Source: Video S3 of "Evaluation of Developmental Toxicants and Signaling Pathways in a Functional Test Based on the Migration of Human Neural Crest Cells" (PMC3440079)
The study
The authors make neural crest cells from human embryonic stem cells and use a scratch assay to test how chemicals and signalling inhibitors act on their migration. A confluent cell layer is scratched with a 20-µL pipette tip to make a cell-free gap, and the cells are followed for 48 h. Other cell types are put through the same assay for comparison.

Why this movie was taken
It is one of the comparison recordings, showing HEK293 cells (a human embryonic kidney line), untreated, imaged from right after scratching. It is a single greyscale panel, apparently transmitted light; no fluorescent marker is mentioned for it. The whole movie (1 min 16 s) covers 48 h of real time, that is roughly 11 min per distinct frame (our estimate). No clock or scale bar is visible in the first and last frames, and the paper gives no scale for it.

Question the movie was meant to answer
What do untreated HEK293 cells do after the layer is scratched, and if they move, in what manner?

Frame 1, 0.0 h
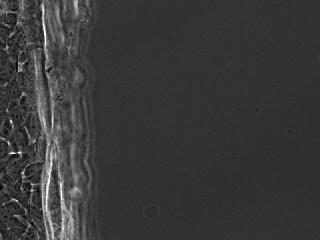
HEK293 cells grow as a crowded sheet, held to one another by cadherin junctions and to the dish by rather weak integrin adhesions; in routine culture the whole layer lifts off easily. Scratching removes neighbours and so frees one side of the margin cells from contact. In many cell types this lets Rac- and actin-driven lamellipodia form at the free edge, and cells then either advance as a connected sheet or break away singly, as mesenchymal neural crest cells can. The comparison here asks whether a kidney-derived line with no added chemical fills the gap at all, and whether it does so by crawling, by spreading, or by dividing and pushing outward.

Just after wounding, the intact layer is confluent, its tightly packed polygonal cells outlined by bright, refractile borders. The margin is not a flat row of cells: long folds parallel to the cut and a blurred band beyond them suggest that the tip peeled the sheet and left it rolled or heaped above the focal plane, probably because cell–cell bonds outlasted attachment to the dish. The gap holds no attached cells, and no lamellipodia are discernible, though the blur could hide thin ones. The opposite wound edge is out of view.

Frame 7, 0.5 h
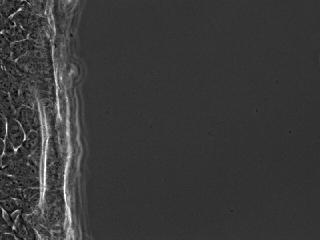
The torn margin is settling rather than migrating: the heaped sheet flattens and draws back slightly, by about half a cell width, and no cell has entered the gap. The fold nearest the intact layer shortens from both ends, and cell texture appears where it was, as if the buckled strip were being laid back onto the dish. A bulge in the outer flap smooths out, and the blurred overhang narrows while a sharper rim appears beside it.

Still-connected cells probably drive this through actomyosin tension and elastic recoil, which pull the loose flap in while the cells beneath regain integrin contacts. A small focus change could account for some of the sharpening, but not for the fold shortening progressively. The speed and the inward direction argue against division or crawling as the cause. The margin moves as one coherent piece, which fits the earlier inference that cell–cell bonds survived the peel. Lamellipodia remain undetectable.

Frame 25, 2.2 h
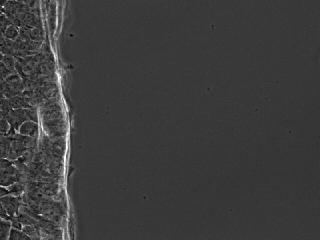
The sheet finishes most of its repair of the peeled margin before it makes any advance: the heaped flap is reabsorbed into a single, thick, continuous edge. The inner fold does not simply shrink from its ends. It kinks midway, splits into two pieces at about 1.6 h, and the lower piece is then lost, leaving a short stub at 2.2 h with continuous cell texture where the rest had been. Meanwhile the parallel bands of the overhang converge on the bright rim, which itself hardly moves, so the outer limit again retracts slightly. Toward one end of the wound the margin is still folded.

Cells probably re-attach patch by patch through integrins, while cortical tension rounds up the free edge; the bright rim suggests a steep edge, but cannot show whether an actin cable lies there. At 2.2 h a few tiny, thin projections appear just beyond the rim, possibly the first lamellipodia, though one frame cannot establish this. No cell has left the sheet.

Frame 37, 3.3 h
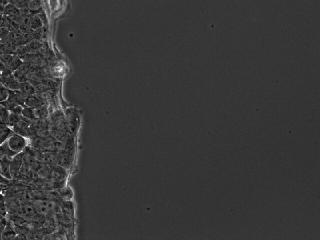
The sheet now makes its first outward advance, in one stretch of the margin only, and as connected cells. By 2.5 h the last stub of the inner fold has faded. A thin outer edge, arising where one small projection was seen at 2.2 h, splits from the old rim and carries a block of margin several cells long outward by over half a cell width. It leaves a sharp step at one end, where the old fold persists, and a notch at the other, from which a taut-looking line runs back into the sheet.

Cells here are probably flattening and spreading onto bare dish once re-attached, as the rim's fading by 3.3 h suggests, though passive unrolling of the flap could contribute. No broad lamellipodium is resolved; the second projection at 2.2 h stayed a small spur. Beyond the step the edge stays put or draws in slightly. A refractile rounded cell sits there. It is probably the blurred round body already visible in the overhang before 1 h, so it has been round too long for an ordinary mitosis; more likely the scratch tore it loose and it has yet to re-attach.

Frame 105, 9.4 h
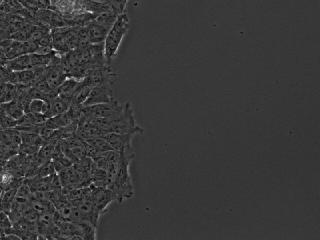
The sheet switches from repair to sustained collective migration. Until about 6 h the central margin barely gains ground, and at 5.3 h its rim is still thick and refractile. It then thins, becomes ragged and moves out roughly two to three cell widths by 9.4 h, with pointed protrusions separated by concave arcs. No cell escapes. One spike leads at 8.4 h but gains little more while its neighbours catch up, so no lasting leader emerges.

Rac-driven protrusion probably anchors the margin at the points while actomyosin tension curves the edge between them. Cells behind stretch outward and many show clear nuclei and nucleoli, suggesting that followers spread and are drawn along through intact junctions. HEK293 cells usually double in about a day, so division alone is unlikely to explain this pace.

The rounded cell re-attaches rather than dying. It shifts to the very rim, still round at 5.8 h, and by 6.0 h has flattened onto bare dish as one spread cell against the margin, with no sign of division. Cells loosened by the scratch can thus rejoin the front. The remaining heap ends up inside the sheet as its margin advances.

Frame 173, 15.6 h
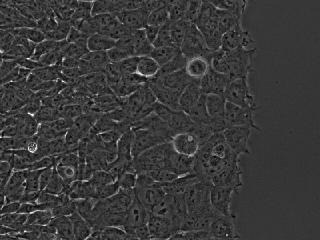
The sheet now migrates collectively and speeds up: its whole visible margin advances about four to five cell widths by 15.6 h, at about half a cell width per hour until 11.5 h and about one thereafter, without a clear pause or a single escaping cell. The front also straightens. The elongated cell in the lagging notch, which had re-spread there at 6 h, is enclosed between its faster neighbours by about 12 h, and the other concave stretch catches up. A pointed protrusion leads at 12.5–13.5 h, then the neighbouring margin draws level, which again argues for shared, short-lived leadership. Junctional tension probably holds fast and slow cells together. The movie doesn't show why the pace rises; broader, better-attached front cells would be one reason.

Cells near the front are broader and flatter, while those further back remain narrow, bright-bordered and often elongated toward the gap. This gradient fits front cells pulling and spreading first, with followers drawn along behind.

Some cells divide meanwhile: rounded cells deeper in the sheet show bar-like metaphase plates at 12.5 h, and three others are rounded at 15.6 h. Division probably replenishes cell number, but so few, scattered mitoses would not drive so continuous an advance.

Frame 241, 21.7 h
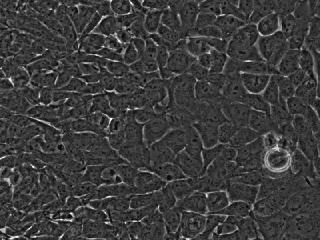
The sheet keeps up its collective migration and carries its margin past the field edge between about 18.7 and 19.7 h. While in view the front stays nearly straight and continuous, advancing roughly two to three cell widths in three hours, and sheds no cell. Closure can't be judged, because the opposite wound edge was never in view.

The sheet stretches along its path while it translates. A cell just behind the margin, recognisable by its refractile inclusion, keeps the front's pace of nearly one cell width per hour until it too nears the field edge at 19.7 h. A rounded cell a little farther back moves at about half that speed, and the rear of the field at about a fifth. In MDCK sheets too, speed falls with distance from the front (PMC5990758). So followers do move, but more slowly the farther back they lie, which fits pulling passed back through junctions, perhaps with their own crawling.

By 21.7 h former bare dish holds a confluent layer of polygonal cells, while many farther back remain narrow and elongated along the direction of travel. Division continues near the former front, sometimes slowly: one cell stays round from 15.6 to 18.2 h before clustering and flattening, and another, round since 19.7 h, shows a faint bar, probably a metaphase plate, beside a small pair that look like new daughters.

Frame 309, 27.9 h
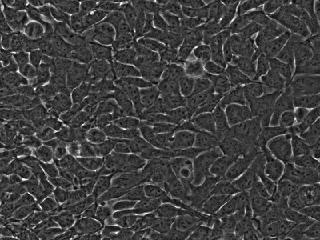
The sheet keeps flowing toward the former gap although its front has left the field, but the flow slows. A cell recognisable by a ring-like inclusion, possibly a vacuole or engulfed debris, moves outward about three cell widths. It covers roughly half a cell width per hour around 23–26 h and closer to a quarter by 27.9 h. Cells on the outer side still move several times faster than those at the rear, so the layer goes on stretching. Neighbours reshuffle somewhat, yet no obvious holes open, so junctions probably remodel while transmitting traction. Slowing could mean crowding, the front meeting the unseen opposite sheet, or simply that the cells in view now lie farther behind the front.

The narrow, gap-directed cells at the rear are largely replaced by more compact polygonal ones, and the front-to-rear shape gradient weakens, consistent with tension relaxing and density evening out.

Division continues throughout the layer, and most rounded cells and daughter-like pairs come and go within about an hour. The bar-bearing cell from 21.7 h is slower: it stays round until it breaks into a bright, irregular cluster at 22.2 h, rounds briefly again and is flat by about 23 h. While round it had been carried outward at about the speed of the surrounding flow; mitotic cells crawl poorly, so its neighbours probably carried it.

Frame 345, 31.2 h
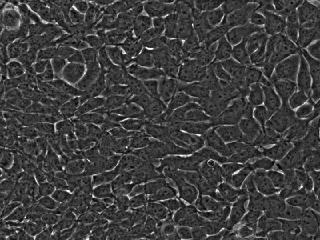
The sheet keeps creeping toward the former gap at the slower pace, while division becomes its most conspicuous activity. What looks like the ring-inclusion cell gains only about one cell width, mostly before 29.5 h. I follow it less surely after 29.0 h, when the ring gives way to a granular, rounded profile and later a small refractile body. A rounded cell nearer the former front still moves about half a cell width between 29.5 and 30.6 h, so the layer has not jammed.

Several mitoses can be followed. A cell with a metaphase-like bar at 28.4 h becomes a bright, irregular cluster by 29.0 h, and other rounded cells change similarly within half an hour, probably anaphase and cytokinesis. They finish without opening holes, so neighbours probably keep their junctions through rounding. Added cells should increase crowding, which may help slow the flow.

A band of cells remains elongated along the flow, so tension has relaxed less evenly than I suggested at 27.9 h.

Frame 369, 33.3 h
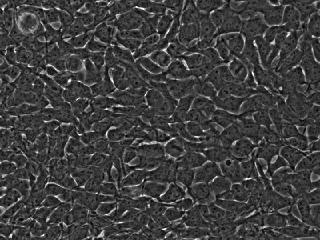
The sheet keeps drifting toward the former gap and hasn't stalled, though most of it now moves less than a quarter of a cell width per hour, slowest at the rear. The small refractile body gains about three quarters of a cell width, over half of it after 32.6 h. A large rounded, haloed structure at the rear gains about as much, but cells ahead of it hardly move and those beside it move more slowly, so the flow alone doesn't account for its travel. It keeps its form throughout, too long for an ordinary mitosis. It is therefore more likely a cell perched on the layer, sliding or crawling over its neighbours; a fluid-filled blister would be less likely to outrun them.

Division continues within this flow. One broad cell near the former front rounds up by 31.5–31.9 h, with a faint bar that is probably a metaphase plate, becomes a bright, irregular cluster at 32.2 h, and is replaced by flat cells at 32.6 h. Nearby, another oval cell shows internal bands at 33.3 h, possibly chromosomes in mitosis. The layer stays closed, so neighbours accommodate the new cells as they move, and crowding hasn't yet stopped them.

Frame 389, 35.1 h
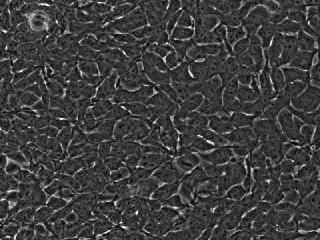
The sheet is still creeping outward, but unevenly: cells at the rear have almost stopped, while those nearer the former front still gain between a tenth and a quarter of a cell width per hour. The dark refractile body, probably the one followed earlier, gains about a quarter of a cell width in all. Arrest has therefore set in first where the layer has been most crowded, farthest from the space it was moving into. The haloed structure gains about half a cell width, nearly all before 34.5 h, while cells beside and ahead of it make no comparable advance. That again suggests a cell sitting on the layer and moving over it, rather than rear cells pressing forward.

Division continues throughout. The banded oval cell from 33.3 h was probably in mitosis: it keeps its bands at 33.6 h, turns into a bright, irregular cluster at 34.0 h and is indistinguishable from its flat neighbours by 34.2 h. A rounded cell farther back becomes a similar cluster at 33.6–34.0 h, and another oval cell shows a bar at 35.1 h, possibly a metaphase plate. The layer stays closed, with neighbours changing shape and partners around the dividing cells, so junctions probably remodel even as net flow fades.

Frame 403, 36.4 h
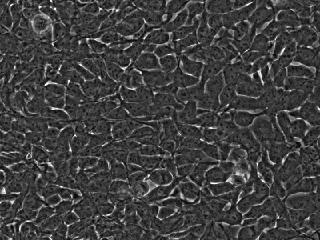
The sheet has almost stopped flowing, yet its cells still divide, and beside one division the layer seems briefly to open. The barred cell from 35.1 h shows two barred profiles at 35.3 h, probably separating chromosome sets, and is flat soon after. From 35.2 h a smooth, sharply bordered patch grows beside it, exceeding a cell's area by 35.6 h. Its interior is as featureless as the bare dish was earlier and matches it in brightness, so most probably cells have parted and exposed the dish; a fluid-filled blister is possible. It is gone by about 35.8 h, so neighbours quickly spread or shift across it. Retraction of a rounding or dividing cell, when crowding leaves little slack, could start such an opening.

The cell next to the patch rounds up with a dark bar by 35.7–36.0 h and shows two dark-centred profiles at 36.1 h. Another barred, rounded cell beside it becomes a bright knot at 36.4 h. Both are probably dividing, and neither looks like a dying cell.

Elsewhere a rounded cell at the outer side, with faint internal bands until 36.0 h, clusters at 36.2 h and is flat or gone by 36.4 h; a cell far behind does much the same. The haloed structure at the rear moves only about a fifth of a cell width.

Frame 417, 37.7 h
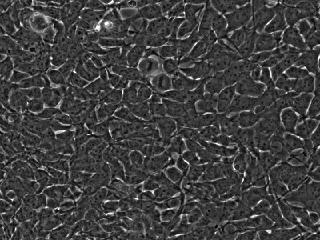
The layer has effectively stopped flowing, while its cells continue to divide and rearrange in place. The haloed structure makes no outward gain, and a small ring-like inclusion visible from 36.9 h shifts by less than about a fifth of a cell width. That fits a sheet held by crowding and mutual contact, although the unseen opposite edge may contribute.

The bright knot resolves into rounded profiles at 36.6 h and ordinary flat cells by 36.9 h, as expected of cytokinesis and re-spreading, and the ground where the layer seemed to open is covered. The inclusion left nearby could be debris or a vacuole.

A probable death appears near the haloed structure. A granular cluster erupts at 37.0 h, then condenses into small, very bright bodies still present at 37.7 h, as an apoptotic cell breaking up might, with no lasting hole around it. Elsewhere, two adjoining rounded cells show dark bars at 37.7 h, probably condensed chromosomes: neighbours in metaphase or daughters late in one division.

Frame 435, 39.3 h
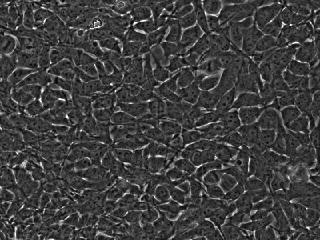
The layer stays put while its cells turn over and rearrange: a small dark inclusion near the former front keeps almost the same position from 37.9 to 39.3 h, which supports arrest of the collective flow.

The barred pair becomes an irregular cluster at 37.9 h, and at 38.1 h a smooth, sharply bordered patch lies where it was, as featureless and as bright as the bare dish had been. Most probably the layer has again parted beside a completed division, though a fluid-filled blister remains possible. Textured cell edges bulge into the patch from the sides by 38.3 h and shrink it to a remnant by 39.3 h, as neighbours spreading into free space would.

The haloed structure breaks into bright patches at 38.5 h and gives way to flat cells by 38.8 h. After some eight hours rounded, it could be a much-delayed mitosis or the perched cell finally spreading into the layer. Nearer the former front, one cell clusters and flattens between 38.2 and 39.0 h, and another cluster follows at 39.3 h.

The suspected dying cell's bright bodies fade by about 38.8 h, leaving a compact granular remnant that fits apoptotic debris, possibly engulfed by neighbours. Through division and loss alike, any gap is small and soon refilled.

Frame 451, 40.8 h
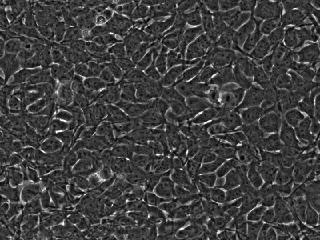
The layer remains collectively arrested while its cells keep dividing and exchanging neighbours in place. The dark inclusion near the former front shifts only about a quarter of a cell width, the suspected apoptotic remnant by a similar amount, and another small dark inclusion hardly moves. This fits local jostling better than renewed flow, although slight drift could contribute.

The clearest division takes about half an hour: a rounded mid-layer cell with a dark bar at 40.3 h becomes two adjoining profiles, each with its own bar, at 40.5 h, and is flat by 40.8 h. The spindle has probably separated the chromosomes before cytokinesis and re-spreading. Nearby, a rounded cell at 40.3 h clusters and then flattens on the same schedule.

A new, smaller smooth patch at 40.0–40.2 h shrinks as the cell against it rounds up, and that cell shows two dark-centred profiles at 40.8 h, probably late in division. The patch may be another small opening at a mitotic cell's flank, this time before it divides; rounding withdraws a cell from its neighbours' edges, though trapped fluid remains possible. Nothing stays open for long, so arrest of migration has stopped neither proliferation nor local spreading.

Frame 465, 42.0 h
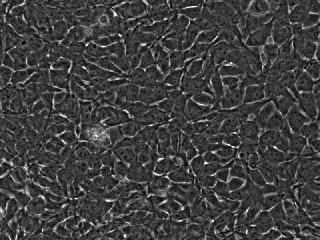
The layer remains arrested, and its cells keep dividing and exchanging neighbours in place. The dark inclusion near the former front hardly moves, nor does the suspected apoptotic remnant at the rear, so the flow has not resumed.

A rounded cell near the former front shows dark internal bars at 41.2 h, clusters at 41.4 h and is nearly flat at 41.6 h, probably passing through mitosis and cytokinesis. A rear cell clusters at 41.2 h and then flattens. Another very bright granular cluster remains at 42.0 h; it could be dividing or dying.

As the two dark-centred profiles flatten at 40.9 h, a smooth patch opens beside them and by 41.0 h nearly reaches a cell's width, with the featureless, dish-like interior seen at earlier openings. It narrows to an ellipse by 41.2 h, lasts to 41.6 h while a cell at its edge rounds and clusters, and then gives way to flat cells. Most probably contacts part where a dividing cell has rounded and pulled in, and neighbours spread back within an hour; a blister of fluid beneath lifted cells can't be excluded. Either way the layer repairs itself without renewed collective flow.

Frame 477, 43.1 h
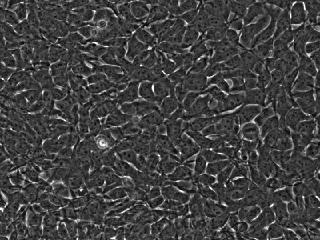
The arrested layer keeps turning over, and the clearest event is probably a cell death. The very bright granular cluster from 42.0 h doesn't split and flatten as dividing cells here do. It shrinks from about 42.4 h into a compact, ringed refractile body that is still intensely bright at 43.1 h. This favours apoptotic blebbing and condensation over cytokinesis, though without a death marker it remains an inference. The body shifts by up to half a cell width and no lasting hole opens, so neighbours probably close in beneath or around it.

Division continues alongside. A large rounded cell breaks into bright profiles at 42.4 h and is flat by 42.6 h, fitting the usual quick schedule, and another cell is rounded at 43.1 h. Next to a persistent ring-like inclusion, rounded profiles cluster from 42.4 to 42.9 h and then largely flatten; this could be a division or transient blebbing. Two ring-like inclusions barely move, so collective flow hasn't resumed.

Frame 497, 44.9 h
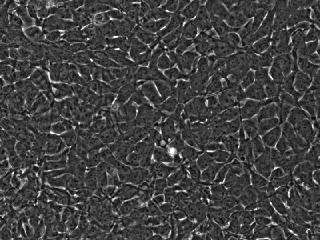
The dying cell's remains travel across a layer that is otherwise staying put, so the cell has probably been extruded and now sits loosely on its neighbours. The bright body moves about four cell widths from 43.1 to 44.9 h, fastest before about 44.0 h and slower by the end, while the ring-like inclusion at the rear shifts by less than half a cell width. A hazy granular remnant drifts more than one cell width roughly the opposite way, so this isn't renewed collective flow. Medium currents or crawling cells beneath could move the body; carriage inside a migrating cell is less likely at this speed. It alternates between ringed, mottled and compact, and small round bodies lie beside it at 44.9 h, probably apoptotic fragments.

The cell rounded at 43.1 h becomes a cluster at 43.4 h and is flat by 43.7 h, probably completing division. Another cell is lens-shaped at 43.7–44.0 h, rounds at 44.3 h and flattens by 44.9 h, but its division is not resolved. No lasting hole opens.

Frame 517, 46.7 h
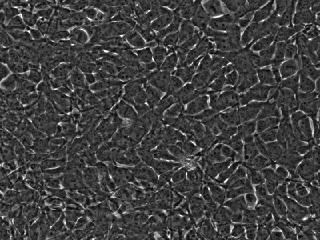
The dying cell's remains now seem to break down where they lie. The small round bodies beside the bright one are still visible at 45.2 h and gone by 45.6 h. The main body stays compact and intense to 45.8 h, becomes streaky at 46.1 h, and by 46.5–46.7 h is a dull, granular patch where neighbouring cell borders converge like spokes. Such loss of refractility fits membrane failure (secondary necrosis) or engulfment by neighbours. The convergence suggests that adjoining cells now grip or close around it, so it may no longer sit as loosely as I suggested. The suspected death at 37 h also left granular material.

The body's net travel falls to about one cell width. The hazy remnant drifts by a similar amount, now in roughly the same direction, while the rear ring-like inclusion hardly moves. Local rearrangement is therefore likelier than renewed collective flow.

Elsewhere a cell rounded at 45.2 h clusters at 45.6 h and is flat by 45.8 h, probably dividing. The layer remains closed.

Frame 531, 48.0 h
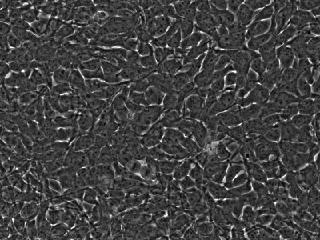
The layer ends the recording closed and collectively arrested, with cells still dividing. The rear ring-like inclusion hardly moves and the hazy remnant shifts by less than half a cell width, yet the dying cell's remains move about one and a half cell widths, mostly after 47.2 h. They brighten briefly at 47.2 h, and the spoke-like borders reappear around their new position at 47.5 h. My idea that neighbours grip the remains now looks too firm: contacts must be transient, or debris above the sheet bends the image of borders below.

A rounded cell at the outer side clusters at 47.2 h and is flat by about 47.5 h, probably completing division; a mid-layer cell rounds at 47.8 h and clusters at 48.0 h, its outcome unseen.

Overall, untreated HEK293 cells moved as a cohesive sheet, without visible single-cell escape, then crowded and slowed while proliferating. This contrasts with the individual migration neural crest cells can show; full gap closure can't be judged.

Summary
HEK293 cells work here as a coupled sheet: cell–cell junctions, probably cadherin-based, keep neighbours together while adhesion and protrusion move them over bare dish. The scratch left a folded, heaped margin (0 h), which the cells drew in and flattened over about 2 h, probably by actomyosin tension and renewed integrin contacts. One stretch advanced by 3.3 h, but the central margin gained little until about 6 h; a cell left rounded on the margin re-spread there at 6.0 h. The sheet then migrated behind short-lived pointed protrusions, at about half a cell width per hour near 10 h and about one after 11.5 h, and its front left the field at 18.7–19.7 h. Outward speed fell steeply with distance from the front, to about a fifth at the rear, so the sheet stretched as it moved. Flow slowed from about 22 h, nearly stopped by 36 h, first at the rear, and did not resume as the cells became compact and crowded. Division was recognisable from 12.5 h to the end. Most mitotic cells rounded, clustered and flattened within about an hour, a few took over two hours, and beside some the crowded layer seemed to open briefly and refill. At least two cells probably died, around 37 and 42 h.

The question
Untreated HEK293 cells do move into the gap, as a cohesive sheet with no visible single-cell escape. The movie answers this clearly for the visible edge: the margin at 0 h has become a continuous front many cell widths farther out by 15.6 h. In the authors' companion recording of untreated neural crest cells, by contrast, elongated cells leave the edge singly. The movie only partly answers how the HEK293 sheet is driven. Pointed protrusions and a speed highest at the front favour active pulling over division behind pushing outward, but growth was not blocked, so its contribution stays unmeasured. Gap closure is not answered, because the opposite edge is never seen.

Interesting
1. The sheet rebuilt its peeled margin before advancing, so early gap measurements may partly report re-attachment rather than migration. I am fairly confident of the sequence, less of the cause. Comparing scratches with removable-barrier gaps, while imaging paxillin and actin, would test it.

2. Collective flow stopped while division continued, suggesting that crowding restrains movement before it restrains the cell cycle. I am confident of the uncoupling in this field. Meeting the opposite sheet could also stop flow, and part of the slowing is expected because the field held cells ever farther behind the front. In MDCK sheets local speed depends on density and proliferation leads to jamming (PMC5990758). Imaging the whole gap with a nuclear and cell-cycle reporter, with and without a proliferation block, and measuring traction, would separate these.

3. Late in the movie, smooth patches opened beside dividing cells (35.2–35.8, 38.1–39.3 and 40.9–41.6 h) and were refilled. Their interiors match bare dish in texture and brightness, so they are most probably transient holes where contacts parted; I am moderately confident, because fluid blisters or very thin cell sheets could look alike. Confocal stacks with membrane and chromatin labels, junction and substrate markers, and a fluorescent tracer in the medium would distinguish them.

